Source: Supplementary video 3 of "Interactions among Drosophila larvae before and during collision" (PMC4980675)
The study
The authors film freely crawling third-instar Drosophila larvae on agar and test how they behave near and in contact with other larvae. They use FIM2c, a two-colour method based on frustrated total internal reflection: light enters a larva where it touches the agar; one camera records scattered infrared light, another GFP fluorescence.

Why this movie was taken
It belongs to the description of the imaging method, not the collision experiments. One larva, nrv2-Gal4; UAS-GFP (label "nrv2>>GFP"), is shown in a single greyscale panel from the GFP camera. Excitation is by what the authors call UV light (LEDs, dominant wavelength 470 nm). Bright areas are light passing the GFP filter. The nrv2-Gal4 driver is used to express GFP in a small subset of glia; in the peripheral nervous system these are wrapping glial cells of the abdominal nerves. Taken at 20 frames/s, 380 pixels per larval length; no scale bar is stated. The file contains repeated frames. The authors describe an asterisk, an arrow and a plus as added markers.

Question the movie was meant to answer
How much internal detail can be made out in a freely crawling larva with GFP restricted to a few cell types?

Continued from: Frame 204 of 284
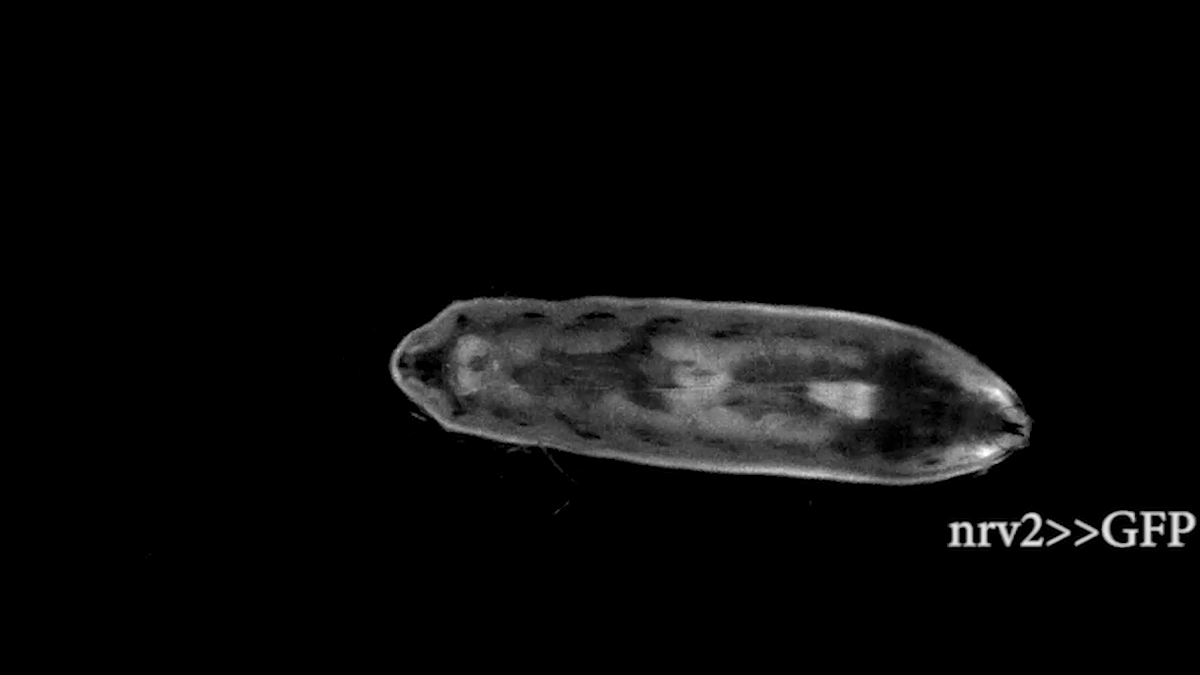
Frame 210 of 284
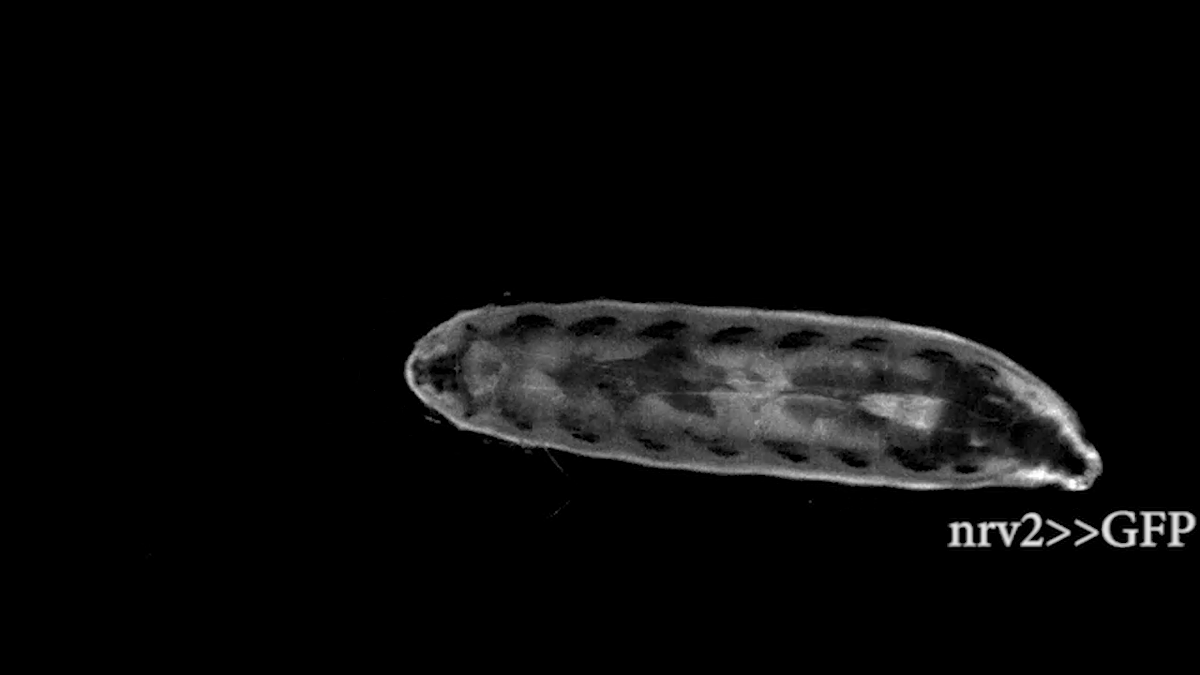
The larva releases the wave through its front, pushing its head out while steering it toward one flank. The stepped head tip first rounds into a blunt dome with little advance, then moves forward and sideways and ends as a narrow knob, while the tail only creeps and the body lengthens. Thoracic muscles are probably relaxing under hemolymph pressure, with more shortening on the inner side of the bend; a lasting turn is not yet shown.

The probable CNS moves before the head tip, briefly narrowing the gap until the head surges, which again suggests a tether with slack. Its rear taper returns and joins a fine line to the mid-body, so reversible stretch or tilt recurs with each stride; the line could be a nerve with labelled glia.

Flank patches now reappear up to the thorax, and the paired anterior streaks sharpen again, while the anal ring dims. These fit renewed front contact and tail relaxation, rather than changes in GFP expression.

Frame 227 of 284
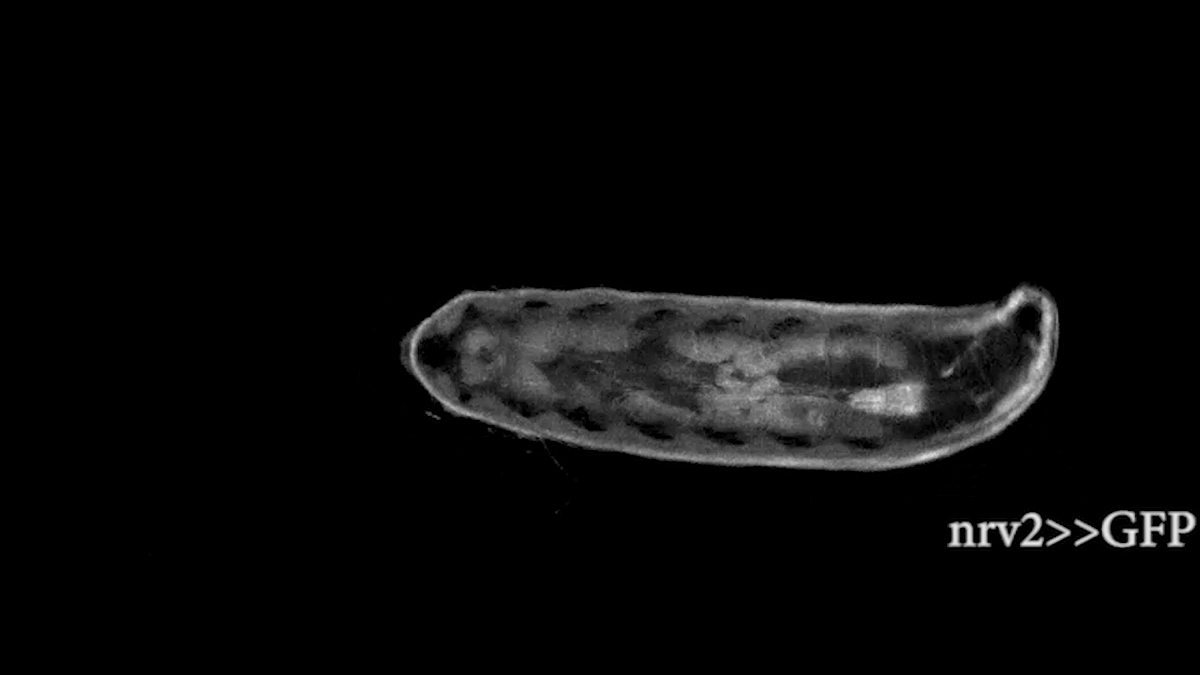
The larva stops striding and swings its head to the opposite flank, with the tail almost planted. The head first rounds and extends twice within the old bend, then straightens into a smooth cone, and only late sweeps rapidly across. The earlier bend was therefore a brief probe, not the start of a lasting turn. In other studies, such head casts come from one-sided contraction of thoracic and anterior abdominal muscles; here those of the new inner flank are probably shortening while the opposite side lengthens.

The foremost flank patches vanish on both sides as the sweep begins. Farther back they weaken on the inner side but persist more clearly on the outer side, as expected if body-wall tension or contact becomes uneven. The thoracic interior was already dark and does not darken further overall, so a lifted front is possible but not shown.

The probable CNS barely turns, slipping slightly backward and staying bright, so the bend lies mostly ahead of it. Fine lines reach forward from it before the cast. During the sweep the paired short streaks ahead of it shrink and rotate, and the inner one ends as an oblique streak aligned toward the head tip. These could be anterior nerves with labelled glia, or tracheae.

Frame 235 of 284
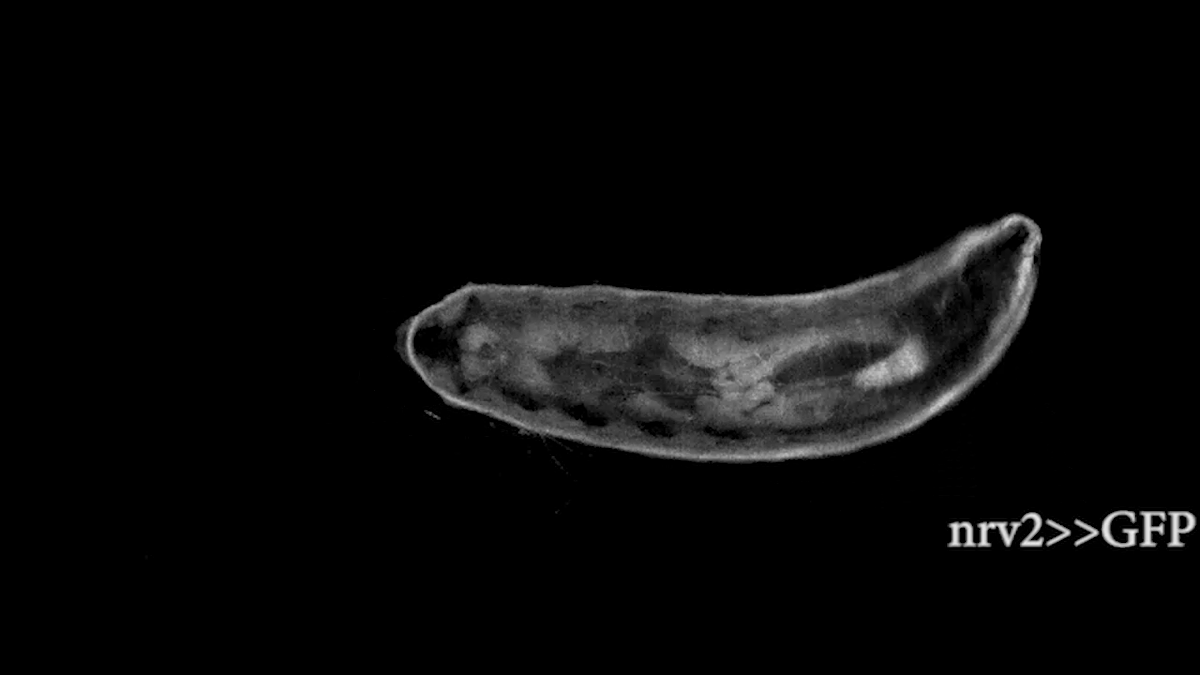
The larva deepens the head cast by recruiting more of its body, so the sharp bend near the head becomes a smooth arc reaching into the anterior abdomen. The tail and mid-body mass stay nearly fixed and anchor the swing. The head first fills out into a smooth cone with little sideways movement, then sweeps quickly, narrows to a stepped knob and slows as it rounds. Inner-flank muscles are probably shortening progressively farther back, while hemolymph pressure keeps the thorax extended.

The probable CNS now turns as well: its front tips toward the inner flank while its rear barely moves, suggesting that the anterior attachments pull it around. My earlier placement of the bend mostly ahead of it no longer holds.

Inner-flank patches fade almost entirely, and the outer ones fade beside the probable CNS but persist behind it, consistent with local changes in tension or contact. The oblique streak shrinks to a spot, briefly looks V-shaped, then dims; this suits a tilting nerve or trachea and leaves its glial identity open.

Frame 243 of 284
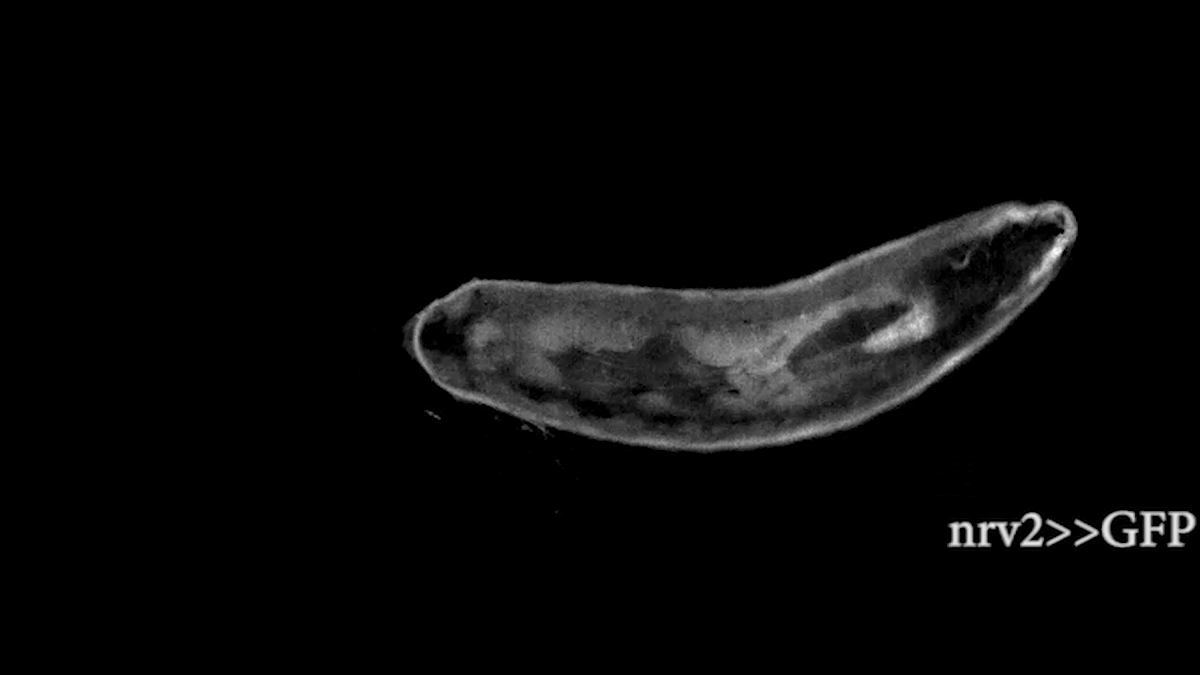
The larva ends the head cast by extending its front along the new heading, then probably begins a stride. The head tip rounds, pushes quickly forward, narrows to a stepped knob, then stops and blunts, perhaps as the mouth hooks grip. The sharp thoracic curve straightens and the bend now sits farther back, in the abdomen. Inner-flank muscles in the thorax are probably releasing while hemolymph pressure lengthens it. Only at the end does the tail creep forward, as the outer-flank patches and anal ring weaken, much as at earlier stride starts, though no wave is yet established.

The probable CNS is drawn forward and toward the inner flank, lining up with the straightened front, its rear taper sharper.

In the dark thorax, a faint streak sharpens into a line that curls into a hook and stays hooked. Changing its shape so fast, it is probably a flexible, slack strand: a nerve with labelled glia would fit, but a trachea remains possible.

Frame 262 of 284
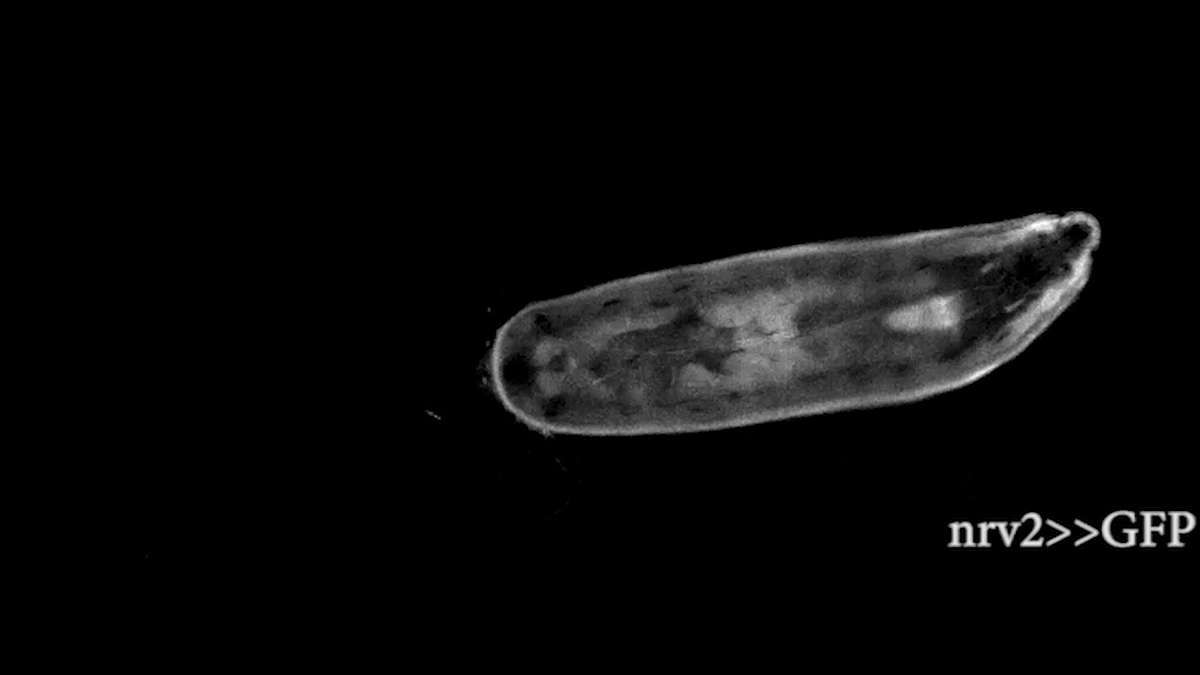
The larva turns its cast into forward crawling: the tail is gathered up to the newly placed head. The head tip makes one last thrust, narrows to a point, then stays nearly still, perhaps held by the mouth hooks. The tail first creeps, then advances faster, rounds up and stops. The bend straightens mostly at the end, as posterior and abdominal muscles probably shorten more evenly on the two sides. The stride suspected earlier is therefore under way, along the new heading.

The probable CNS hardly advances once the head stops, but finally swings toward the body axis and its rear taper shortens, probably through slack or tilt. Smaller flank patches now line both sides, and the anal ring reappears, fitting changed tension and contact.

The hooked strand shortens into a rod, matched by a streak on the opposite side. It is thus probably one of the paired streaks seen earlier. A fine line briefly joins the opposite streak to the front of the probable CNS, favouring nerves with labelled glia, though tracheae or discs remain possible.

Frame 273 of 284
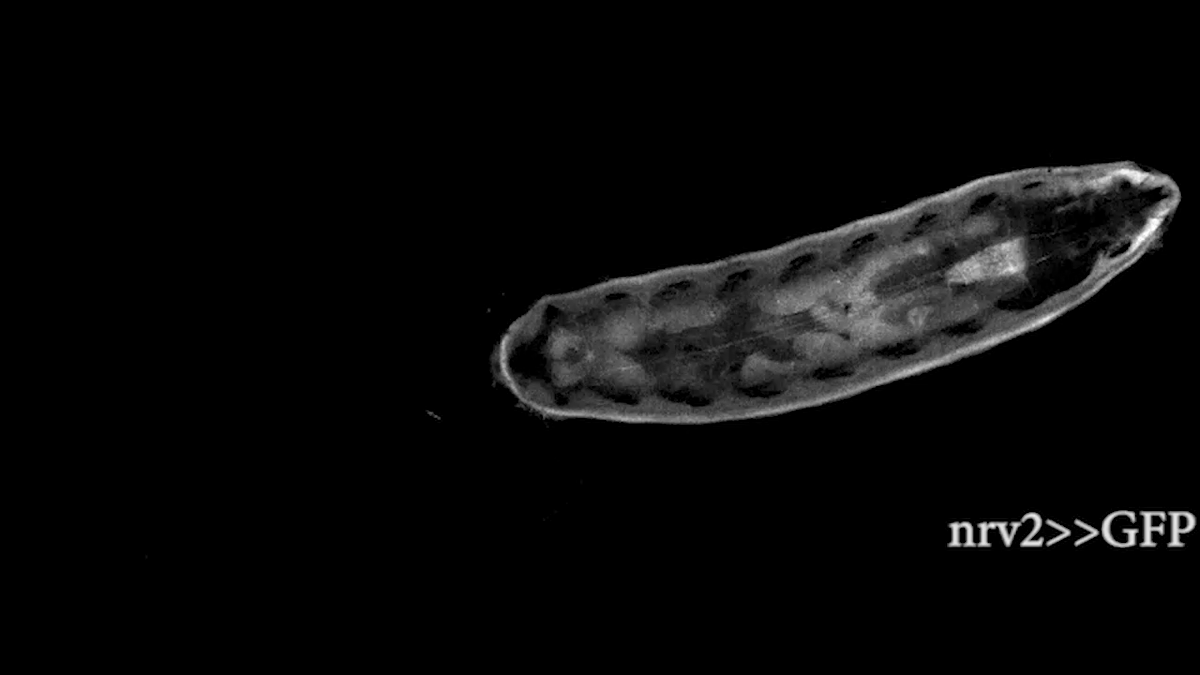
The larva carries the stride through to its head and completes its first visible advance along the new heading. The tail stays planted while the thorax bulges and the head knob rounds into a dome; the front then surges, tapers to a point and slips back slightly. Thoracic muscles probably shorten and then release, letting hemolymph push the head out. Flank patches return from the rear to the thorax, now on both sides, consistent with tension or contact recovering evenly once the cast has ended.

The probable CNS starts forward before the head surges, then slows as the anterior segments lengthen, again suggesting slack in its tether. It sharpens into a flat-fronted, tapering organ with thin processes at its front corners and fine lines running ahead and behind. This best supports CNS glia and nerves with wrapping glia, though tracheae are not excluded. Its mottling does not resolve individual cells, and the broad lobes and anal ring show that much visible signal is probably non-glial.

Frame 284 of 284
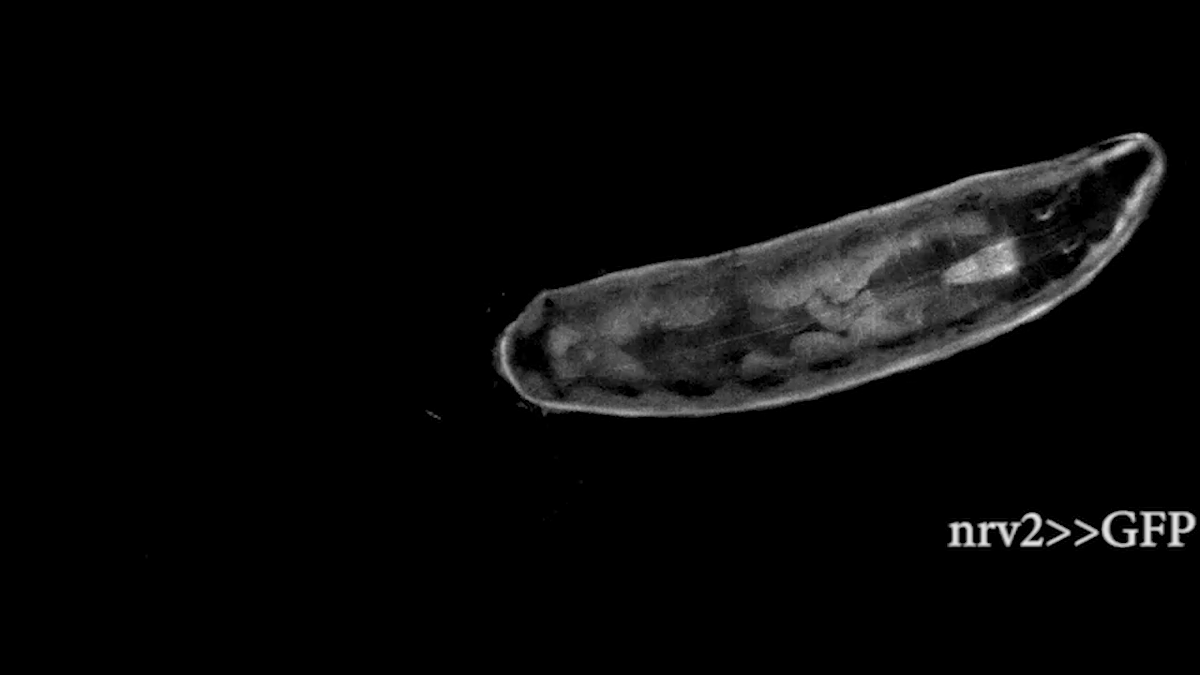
The larva starts another head cast before any new stride is visible, sharpening its existing curve instead of continuing straight ahead. The head tip first rounds, then pushes into a narrow knob and pauses, perhaps as the mouth hooks probe or grip; only at the end does it sweep quickly toward the inner flank. The tail stays planted, so thoracic muscles on that flank are probably shortening against a fixed rear. Flank patches fade most on the inner side and anteriorly but persist along the outer rear, and the anal ring dims, again consistent with uneven tension or contact.

The probable CNS barely moves and keeps its taper. As the thorax bends, the paired streaks shorten and the inner one curls into a hook, as in the previous cast. That recurrence supports slack, flexible strands, possibly nerves with labelled glia. The GFP view therefore reveals organ-scale movement and fine strands in a freely moving animal. Single glia are at its limit: the cell the authors marked was visible as a fleck only in some postures, and none can be told apart inside the cord.

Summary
The larva crawls by tail-to-head peristaltic waves. Body-wall muscles, driven by the ventral nerve cord through segmental nerves, probably contract in sequence and use hemolymph pressure to extend the front. The movie shows the outcome, including a dark band running forward along the flanks, not individual contractions. Five forward strides overlap slightly, the front still extending as the tail starts in: frames 1–26, 24–57, 54–80, 186–216 and 244–272. Each gathers the tail toward a nearly fixed head, then advances the front over a planted tail, by about a sixth of a body length. The repeats are confined to one held image (80–185); elsewhere strides last about 27–31 frames, roughly 1.4–1.5 s if the file keeps the stated 20 frames/s. The larva probes one flank by frame 210, casts its head to the other by 227 and deepens the bend by 235. It extends along the new heading by 243, strides along it until 273, and starts another cast by 284. Inside, the mid-body mass, probably gut, follows the tail part-way (about half its advance at 186–195), while the nerve cord moves less and surges later with the anterior segments. Rapid brightness changes elsewhere probably reflect contact, tension or tilt, not new GFP expression.

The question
The movie answers the question well for organs and only partly for cells. GFP restricted mainly to glia leaves one compact, tapering organ, which the authors mark as the ventral nerve cord, that can be followed through strides and head casts (frames 54, 195, 235 and 284). Fine lines in the rear abdomen, marked by the authors as segmental nerves, fit labelled wrapping glia; similar lines lie behind and ahead of the cord at 54, 273 and 284. Unmarked lines could still be tracheae, and lines disappear with posture, as in the dark thorax at 235. One glial cell marked by the authors is a small fleck with a process, visible around 72–79 and 186–189, and lost as the body wall contracts. Gut-like masses, cuticle edges and anal-region lobes (195) also shine, so signal is not proof of nrv2 expression. The paper's infrared movie of a wild-type larva shows similar flank patches, mid-body brightness and tail lobes but no such bright wedge. That favours GFP in the cord, although the light differs and a GFP-negative larva under the same settings is still needed.

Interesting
The nerve cord shortens by roughly a sixth to a fifth and its rear taper blunts as the wave reaches it, in each stride (frames 13–19, 43, 71, 202–204, 266), often brightening, and then it recovers. Its distance from the head also dips just before the head surges (73, 206). Its attachments may have slack that spares nerves from stretch, or the cord may tilt. The movement is clear; the cause is uncertain. Side-view imaging with separate labels for cord, nerves and body wall would distinguish sliding and stretch from tilt.

While gut and cord slide forward by about 5% of body length between 75 and 186, the flank patches and the marked glial cell stay nearly fixed. The cell is therefore probably held to the body wall, so peripheral nerves must accommodate sliding between cord and wall at each stride. The movement is well measured for this one cell only; labelling many wrapping-glia nuclei would test it.

A thoracic strand curls into a hook during both larger casts (243, 284) and straightens into a rod by 262. It could be a slack nerve buckling on the inner flank. I am moderately sure of the curling, but not of its identity; neuronal and tracheal markers would settle it.

Flank patches fade as the tail is gathered and return rear to front (71–75, 195–210); in casts they fade most on the inner flank (235, 284). They may report local tension or contact. The pattern is fairly consistent, the cause tentative. Simultaneous infrared contact imaging and muscle calcium imaging could test it.

